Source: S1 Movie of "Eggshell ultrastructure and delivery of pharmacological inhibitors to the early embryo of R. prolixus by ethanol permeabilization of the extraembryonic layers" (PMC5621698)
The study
The authors examine the structure of the eggshell of Rhodnius prolixus, a blood-sucking bug that carries Chagas disease, and test how permeable it is to different solvents and dissolved molecules. The egg is closed at its anterior pole by a lid, the operculum, whose rim bears small pores called aeropiles; the rest is covered by a stiff chorion.

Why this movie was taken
To watch a single egg put into a droplet of ethanol under a stereomicroscope. In the matching experiment the eggs were fertilized and 0-6 h after laying. No dye, fluorescent marker or genetic change is mentioned; contrast comes from the light and the egg itself. There is one panel. The egg starts outside the large dark rounded area, presumably the droplet, and is later inside it. White spots may be light reflections. No clock is printed and the frame interval is not given; many frames are repeats. A scale bar is at lower right, but its value is hard to read.

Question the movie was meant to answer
Does the appearance of the egg change after it is placed in ethanol, and if so, where and how fast?

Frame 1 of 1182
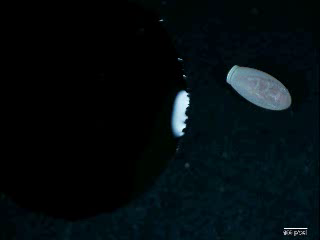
The egg is a large, yolk-filled cell, newly starting embryogenesis if it matches the 0-6 h eggs of the paired experiment, sealed in a stiff chorion that the mother's follicle cells secreted before laying. That shell has to let oxygen in while holding water back. In Rhodnius, earlier work places the main gas route at the rim of the operculum, where aeropiles lead into the shell, while waterproofing layers beneath the chorion limit water loss.

Here the egg is still in air, outside the dark droplet, with its collared, opercular end toward it. The lid is closed and the outline is smooth and full, with no sign of collapse or leakage. The chorion looks pale and milky, probably because air held in its fine structure scatters light. The faint pink mottling over the middle and posterior is probably yolk seen through the shell; Rhodnius oocytes take up a pink haem-binding protein from the mother's blood, though uneven shell reflection could add to the pattern.

Ethanol will test this barrier. Its low surface tension should let it wet narrow pores that water may not enter. If it displaces air, the shell should turn more transparent, and where that begins would point to the entry route. Clearing alone would not prove that ethanol reaches the embryo.

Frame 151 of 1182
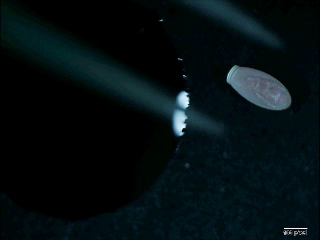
The egg stays intact and sealed in air: its lid remains seated, its outline keeps the same full curve, and the chorion stays milky, so this stretch is the untreated baseline. Its steady look suggests that the air-filled shell is optically stable when dry, and that neither standing in the light nor being near the droplet is enough to clear it. Any ethanol vapour reaching the egg has had no visible effect, although this does not show that vapour cannot enter the shell.

At the end, two out-of-focus tips, probably forceps, reach in on either side of the egg, apparently to move it. The shell turns duller just as they arrive, by roughly a seventh, all at once rather than from one pole, while the dish around it keeps its brightness; the tips probably shade the egg from the lamp, so this should not be read as the start of clearing. The egg has not yet touched the liquid.

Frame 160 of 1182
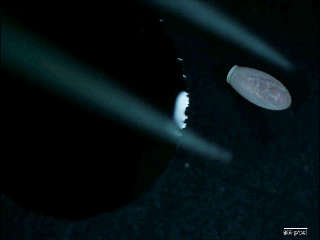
The egg has not changed: it is still dry in air, its lid shut, its outline full and its shell milky from end to end, so the air-filled chorion is still the untreated barrier. The forceps tips come down on either side and look sharper, but they have not gripped or shifted the egg, so the shell has not yet been mechanically loaded or wetted.

As the tips move, the bright flecks over the middle and posterior of the shell soften and the opercular collar takes on a slight tint, while the shape of the egg stays the same. This fits shading and reflected light from the tips better than any change in the shell. It also strengthens the view that some of the mottling is surface reflection from the chorion, although the pink beneath it persists and is still probably yolk. Any real clearing should be judged once the tips have withdrawn.

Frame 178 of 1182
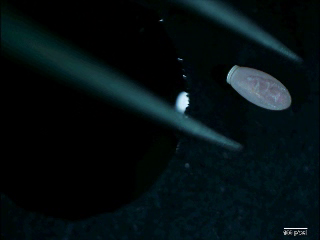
The egg remains dry, closed and unchanged: its lid is seated, its outline is full, and the chorion is milky from the opercular collar to the posterior pole, with the pink, probably yolk, still showing through. The forceps tips shift around the egg without gripping or moving it, so the shell has been neither squeezed nor wetted.

The slight tint on the collar fades again as the tips move, while the shell's shape and milkiness hold. A reversible change like this supports reflected light rather than liquid entering through the aeropiles, since ethanol filling the air spaces should not drain out so quickly.

One arm of the forceps passes over the droplet's edge. The droplet keeps its outline, so the arm is probably above the liquid. If it did pick up ethanol, though, the shell could be wetted where it is gripped before immersion, which matters when judging where any clearing starts.

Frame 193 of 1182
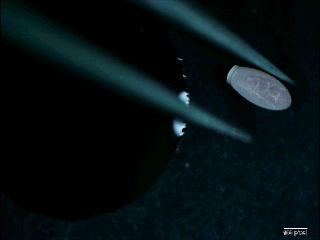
The egg remains dry and shows no response: it has not moved, its lid is seated, its outline is full, and the chorion is milky from collar to posterior pole, with the probable yolk colour still showing through. One forceps tip now lies close along the posterior half of its flank, while the other is still well clear on the opposite side. The shell neither dents nor shifts, so any contact is light and the egg is not yet gripped.

That position matters for the coming test. A hold on the flank would load the chorion away from the operculum, leaving the lid's seam and its aeropiles free to meet the ethanol. The flank by the tip looks as milky as the rest, so there is no sign that the forceps have carried liquid onto it. The arm over the droplet still leaves the liquid's edge undistorted, which again suggests it is held above the ethanol.

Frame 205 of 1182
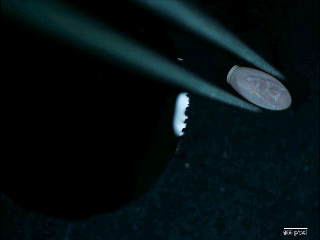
The egg is still dry and mechanically undisturbed, but the forceps have now closed in on both flanks. The second tip swings in and stops against or just beside the side opposite the first, so the pair brackets the middle to posterior part of the shell. The egg neither rolls nor dents, and its lid and collar stay in place, so any load is still too small to show. A firm squeeze would test the stiffness of the chorion, backed by the yolk-filled cell inside, but that has not happened yet.

The shell stays milky, so its air spaces are probably still filled with air. The flank beside the arriving arm darkens a little and the collar regains its faint tint, as it did when the tips passed before, so shading and reflected light remain the likelier cause than wetting. As the arm moves off the droplet's margin, the liquid's edge is unchanged, which supports the view that the arm passed above the ethanol.

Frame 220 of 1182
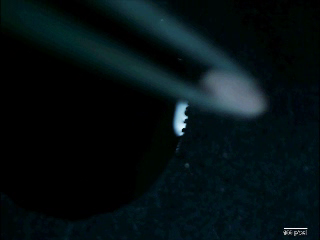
The egg is now gripped and lifted, and its shell bears the squeeze without visible failure. It first shifts slightly along with the closing tips, moving as one rigid body with lid and collar in place and no dent or leak. It then rises out of focus and is carried toward the droplet. A stiff chorion backed by incompressible yolk would spread a load like this. The hold is on the flanks, so the opercular seam is probably spared, although small cracks or a slightly loosened lid could not be seen at this blur.

The mottling moves with the egg through the first small shifts, so it probably belongs to the shell and yolk more than to fixed lamp reflections. Its later disappearance, with that of the collar, is defocus and not clearing. The egg is still outside the droplet's margin and remains pale, so there is no sign yet of ethanol entering the shell.

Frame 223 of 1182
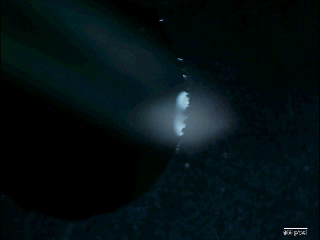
The egg is probably still in air, lifted higher and now carried across the droplet's margin, so ethanol has not yet tested the shell. The pale haze straddling the margin is most likely the egg between the tips. A faint pinkish patch farther up the arms makes this less than certain. Either way, the lid, collar and flanks can't be resolved, and the fading is strong defocus, not the chorion clearing.

The droplet's rim keeps its position and shape beneath the haze, with no sign of liquid drawn up or pushed aside, so the egg has probably not touched it. The rim's bright reflection splits in two, probably because the egg or forceps block part of the lamp.

Which part of the shell will be wetted first can't be told here. If the whole egg goes in at once, a later clearing that starts at one place would reflect local permeability more than the order of wetting.

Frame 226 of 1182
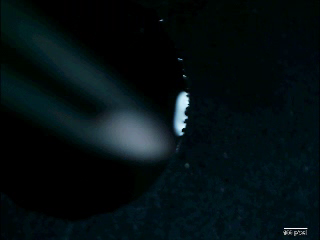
The egg now hangs entirely over the droplet, probably still in air just above the ethanol. The pale oval sits where the two forceps arms converge and has travelled inward with them, which settles that the earlier haze at the margin was the egg. The fainter patch farther up one arm also moved with the forceps, so it is probably light on the metal.

The droplet's margin keeps its shape, and its bright reflection is whole again now that the egg no longer blocks the lamp. A surface touched by a wettable object would usually rise or bulge, so contact seems unlikely, though a light touch inside the margin could be missed.

The egg stays pale with a slight pink cast, as expected if the chorion is still air-filled over yolk. It is too blurred to tell the opercular end or check the lid, so its brightness here can't serve as a time-zero measure of clearing.

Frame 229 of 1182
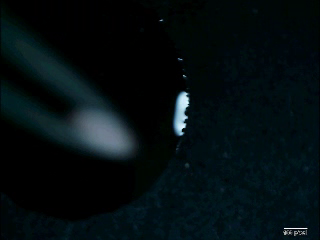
The egg is being carried deeper over the droplet and lowered toward it, probably still through air, so the shell has yet to show any response to ethanol. The blurred oval moves inward with the converging arms and becomes smaller and better defined at each step, as expected when an object descends toward the focal plane. The gain in crispness is therefore refocusing and not a change in the chorion. The droplet's margin and its reflection stay fixed, which gives no sign of contact, though a small disturbance inside the dark area could be missed.

The egg keeps its pale, faintly pink look along its length, consistent with air still scattering light in the shell. The lid can't be resolved, but if the egg has not been turned since it was gripped, its opercular end lies between the arms and the posterior pole points outward. Forceps near the operculum could then partly hide, or hold liquid against, the aeropile-bearing rim once it is wetted.

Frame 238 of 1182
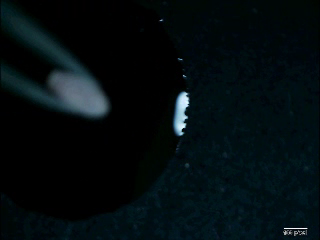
The egg is still being lowered over the droplet and shows no response to ethanol: it stays pale and faintly pink from end to end, as expected if the chorion still holds air over the yolk. It is carried farther inward and sharpens steadily along with the forceps arms, so the change is the approach to focus. The droplet's margin stays still, and the egg is probably not yet wetted, though first contact inside the dark area could be missed.

The egg keeps a smooth, full oval between the arms, with no gross buckling of the shell under the grip. Its inner end now looks blunt, as expected of the lidded pole if the egg has not been turned, but the collar and lid seam are unresolved. That end sits in the open gap while the arms lie along the flanks, so my earlier concern that the forceps might cover the aeropile-bearing rim now looks less likely. The slightly brighter outer end is probably uneven lighting.

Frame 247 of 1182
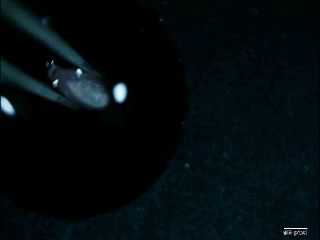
The egg has now met the ethanol, and its shell is probably starting to take the liquid up. Contact comes abruptly: the droplet's reflection at the margin fades and new ones appear beside the egg, as expected when the liquid surface deforms around a wetted object. The shell first turns from pale pink to grey all over, probably because wetting removes surface scatter and glare.

A difference along the egg then appears. The end between the forceps, whose neck-like outline now supports its being the opercular pole, turns dark and more see-through with a purplish cast, while the posterior half stays grey and milky. Ethanol displacing air from the chorion near the operculum would do this, perhaps entering by the aeropiles. Earlier wetting of that end, or shade from the forceps, could also contribute, so the route is not settled.

The bright spots around the collar and flanks may be escaping air or meniscus glints. The egg keeps its full shape, and nothing yet shows ethanol reaching the embryo.

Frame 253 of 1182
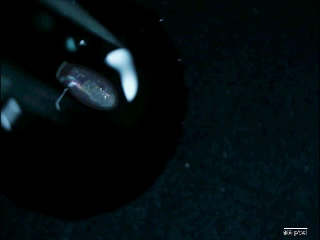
Ethanol has probably begun to fill the chorion from its opercular end. As the forceps open and release the egg, a narrow band of shell just behind the collar turns darker and more see-through, with a distinct rear edge that reaches about a seventh of the way from collar to posterior pole. The rest of the opercular half is only dulled and still scatters light. A sharp edge that starts beside the operculum and moves back is what liquid entering near the lid's rim and replacing air would produce. Egg movement and refocusing limit how precisely its early speed can be judged.

A brighter, milky patch also narrows along the upper face of the middle and posterior, leaving duller flanks. It lies well away from the band behind the collar, so it is probably a separate event: the last dry crest of the egg being covered by liquid, or lamp reflection changing as the surface moves. It is weak evidence for entry through the flanks.

The bright spots beside the egg stretch and shift as the forceps open, so they were probably meniscus glints, not escaping air. The collar and lid look in place and the outline stays full, with no sign of rupture or yolk leakage.

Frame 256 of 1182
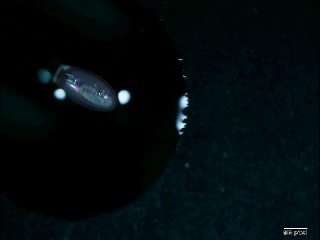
Ethanol has probably gained a clear foothold in the opercular end of the shell. The darker, see-through band behind the collar persists with a sharp rear edge, now about 15% of the way to the posterior pole, while the shell behind it remains evenly dulled and light-scattering. The forceps have let go and leave the liquid, yet the band stays, which rules out their shade as its main cause.

The bright patch along the upper face of the middle and posterior becomes narrower and more broken. It changes as the liquid surface relaxes and its glints become round, so surface wetting or altered lighting probably accounts for much of this loss; it need not mean that air inside the shell is being replaced there.

The shell keeps its full shape and closed lid, with no leaking yolk. Whether ethanol has passed the inner waterproofing layers can't be told.

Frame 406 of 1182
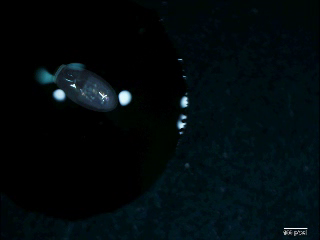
Ethanol is probably advancing through an air layer in the chorion as a single front from the operculum. The edge first seen just behind the collar moves steadily back while the egg lies still and in focus, from about 15% to 40% of the distance between collar and posterior pole. The shell turns darker and more see-through as it passes and then stays so, while shell ahead of it remains evenly pale. The front covers ground quickly at first and already slows within this stretch.

The edge crosses the egg as a band and reaches a given distance at almost the same time on both flanks. That argues against leakage through the side walls and fits entry near the operculum; in Rhodnius both aeropyles and micropyles are concentrated in the opercular region [PMC13409908]. Ethanol soaking into the chorion material itself could also raise its transparency, but so sharp an edge fits filling of connected spaces better.

The bright strip along the upper face breaks into scattered flecks early on, as a separate change well ahead of the front. The lid and outline hold, with no visible yolk leakage. The front does not show whether ethanol has reached the embryo.

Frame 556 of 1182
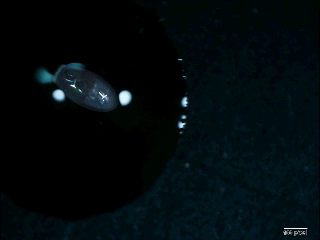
Ethanol is probably still filling the chorion, and its front now crosses the middle of the egg: the edge moves from about 40% to just over half of the distance from collar to posterior pole. It advances only about half as fast as in the previous stretch. The shell behind it is uniformly dark and see-through, with yolk probably showing through, while nearly the whole posterior half stays pale and so probably still holds air.

The edge stays sharp and reaches the midpoint at almost the same time on both flanks, so the direction continues to favour entry near the operculum over leakage through the side walls. Pale flecks disappear where the front passes them, which suggests that they depend on air in or under the shell and are not only lamp reflections.

Slowing is expected when liquid is drawn along a lengthening path and the gas ahead has no open way out. Ethanol that coagulated yolk proteins would be expected to make the egg more opaque, so this clearing looks like a shell response. The lid and full outline hold, and entry into the embryo remains untested.

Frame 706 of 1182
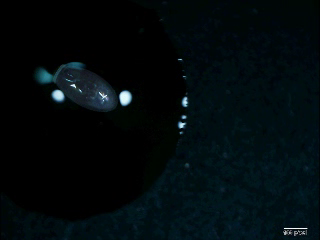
The filling front is probably still moving, but more slowly: it goes from just over half to about 60% of the distance from collar to posterior pole, roughly half the rate of the stretch before. The dark, see-through region therefore grows by a narrow strip, and the shell beyond it keeps its paleness. The pale flecks fade mainly within that strip, so they are lost as the front reaches them, not all over the egg at once.

The lower flank now lags slightly, and the step from pale to dark becomes fainter there. The shell may scatter less light toward the posterior, or some air may be left behind in pockets; the curve of the egg and its uneven lighting could add to this.

Slowing fits liquid entering from the opercular end, because the filled path lengthens and the air trapped at the far, closed end must be compressed or dissolve. The lid and full outline hold, the egg keeps its width, and nothing leaks or whitens. The visible response still appears confined to the shell, although slow ethanol entry into the embryo could go unseen.

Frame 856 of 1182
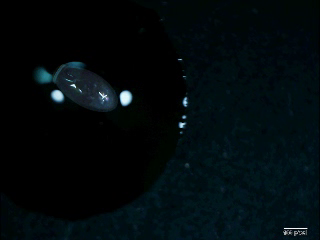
The shell has not reached a plateau: ethanol is probably still creeping toward the posterior pole. The front moves from about 60% to about two-thirds of the way along the egg, and the strip it crosses darkens clearly while shell already cleared behind it stays constant and shell farther back stays pale. This local change separates it from drifting lamp light, which should alter the whole egg.

The advance is now slow enough to miss by eye, and the step it leaves is fainter than before. Liquid drawn along a filled path that keeps lengthening would slow in this way, and air trapped at the closed posterior end would slow it further. A few faint flecks remain in the cleared middle; since the front has passed them, they are more likely to be yolk or shell texture, or reflections, than air pockets.

The closed lid, full outline and unchanged width show no gross collapse, and nothing leaks. Strong, rapid water loss to the ethanol would probably dent the shell or shrink its contents, so none is evident, but a stiff chorion could hide a small loss. Slow ethanol entry into the embryo also remains possible.

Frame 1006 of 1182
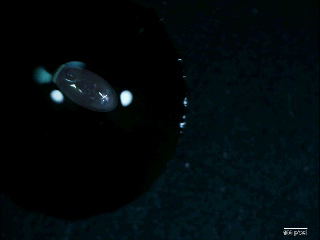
The clearing continues, though barely perceptibly: ethanol is probably still pushing the front back, from about two-thirds to a little over 70% of the distance from collar to posterior pole. Only the strip just ahead of the previous edge darkens. The cleared shell behind it is unchanged, and the posterior end stays pale, so the chorion there probably still holds air. That paleness is therefore unlikely to be only lamp light from the curved shell, since shell that looked the same has turned dark as the front arrived.

The front has slowed steadily since contact without a break, which fits one continuing process better than a finished response followed by drift. The bright reflection on the posterior face overlaps the front, so its exact edge is now less certain.

The glints at the droplet's margin shrink to about half their area, probably as evaporating ethanol alters the curve of its edge. The egg shows no whitening that would suggest its shell is drying and refilling with air. Its lid stays shut and its outline full, without leakage, but this does not exclude slow ethanol entry into the embryo.

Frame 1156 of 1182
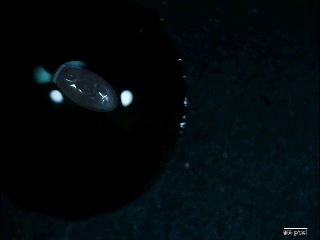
The shell is still clearing very slowly toward the posterior pole, so ethanol has probably not finished filling it. The front reaches about three-quarters of the way along the egg: the strip just behind that point darkens, the long-cleared middle stays constant, and the last part of the shell remains paler. The change is small and partly hidden by the bright reflection on the posterior face, so the position of the edge is approximate.

Taken together, the dulling of the whole shell at wetting and the single front that has slowed all the way from the operculum fit a connected air layer filling with ethanol, probably through the aeropyles. The distance covered has risen roughly as the 0.4 power of the time since contact, a little slower than the square-root law expected for liquid drawn into a uniform open channel. Air trapped at a closed posterior end, or finer spaces there, would explain the shortfall, though the egg's curvature could also contribute.

The margin glints shrink a little more and then hold steady. The lid and full outline hold without leakage. A cleared shell says nothing firm about the embryo: the inner waterproofing layers may be holding ethanol back, but only a tracer or a viability test could show that.

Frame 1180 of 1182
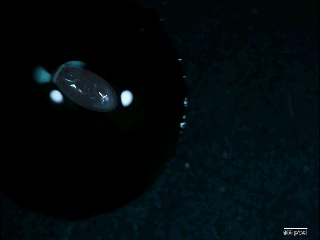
The egg changes too little over this short stretch to see by eye. The movie ends with about three-quarters of the shell, counted back from the collar, dark and see-through, and the posterior end still paler. A very slight further darkening just ahead of the last edge follows the same slow trend, but so short an interval can't establish it alone. The end of the film is therefore not shown to be the end of the filling; the remaining pale shell probably still holds air.

The faint flecks in the cleared middle keep their places, as expected if they are yolk texture, shell pattern or reflections rather than air. The lid stays seated and the outline full, so the ethanol has caused no gross collapse or leakage by the end.

The egg is never taken out of the liquid, so the movie can't show whether the clearing would reverse on drying, as expected if it comes only from air being displaced.

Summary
The *Rhodnius* egg is a yolk-filled cell in a stiff chorion that must admit oxygen yet limit water loss. Its shell probably looks milky because fine air spaces scatter light. In air (frames 1-205) it stayed milky, closed and full. It was gripped and lifted around frames 205-220 and met the ethanol between 241 and 243.

The whole shell dulled at contact, probably through surface wetting, and a bright strip along its upper face broke up over the following tens of frames. By about 251 a sharp dark edge stood just behind the collar. From there one continuous front moved toward the posterior pole, leaving darker, more see-through shell behind it: about 15% of the collar-to-pole distance at 257, 40% at 405, half at 515, 60% at 705-745 and three-quarters near 1080. It slowed throughout and had not clearly stopped when the movie ended.

Ethanol displacing air from connected spaces in the chorion, probably entering through the aeropyles, best explains this; in Rhodnius these pores are concentrated in the opercular region [PMC13409908]. The lid, outline and width held, with no visible leakage. Times are frame numbers only, because no clock or frame interval is given.

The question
Yes, the egg's appearance changes in ethanol: the milky shell becomes dark and see-through. Frames 1 and 238 (before) against 556 and 1180 (after) show this clearly. Where: clearing starts behind the collar (251-257) and advances toward the posterior pole, reaching the midpoint at almost the same time on both flanks (frames 513-517), which argues against entry through the side walls. The posterior end is still paler at the end and probably unfilled. The aeropyles themselves are not resolved. How fast: about 272 frames from contact to the midpoint and about 840 to three-quarters. The repeated frames fall at even spacing and no cut was found, so the slowing is real in relative time, but the unknown frame interval prevents a rate per second. With one egg and no control liquid, ethanol specificity and entry into the embryo remain untested.

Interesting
1. The front's distance grew roughly as the 0.4 power of time since contact (fits 0.35-0.41), slower than the square-root law expected for liquid drawn into a uniform open channel. Trapped gas that must be compressed or dissolve, or finer spaces toward the posterior, could cause this; the egg's curvature may contribute. Sure of the slowing, moderately sure of the exponent, unsure of the cause. Test: film with a clock, repeat under vacuum or with degassed ethanol, and map the air spaces by micro-CT.

2. The front crossed both flanks nearly together to the midpoint, then the lower flank lagged and the pale-to-dark step grew fainter (556-856). The air layer may be continuous around the shell anteriorly but thinner or more divided farther back; curvature and lighting are alternatives. Moderate confidence in the pattern. Test: seal the aeropyles or pierce the posterior shell and see whether the direction changes, and rotate the egg.

3. The egg's width did not change measurably and nothing whitened (261-1180), although ethanol can dehydrate cells and coagulate proteins. An inner layer may hold it back, but a stiff shell could hide early damage. Low to moderate confidence. Test: weigh eggs, measure ethanol inside them, score hatching, and repeat after removing wax.

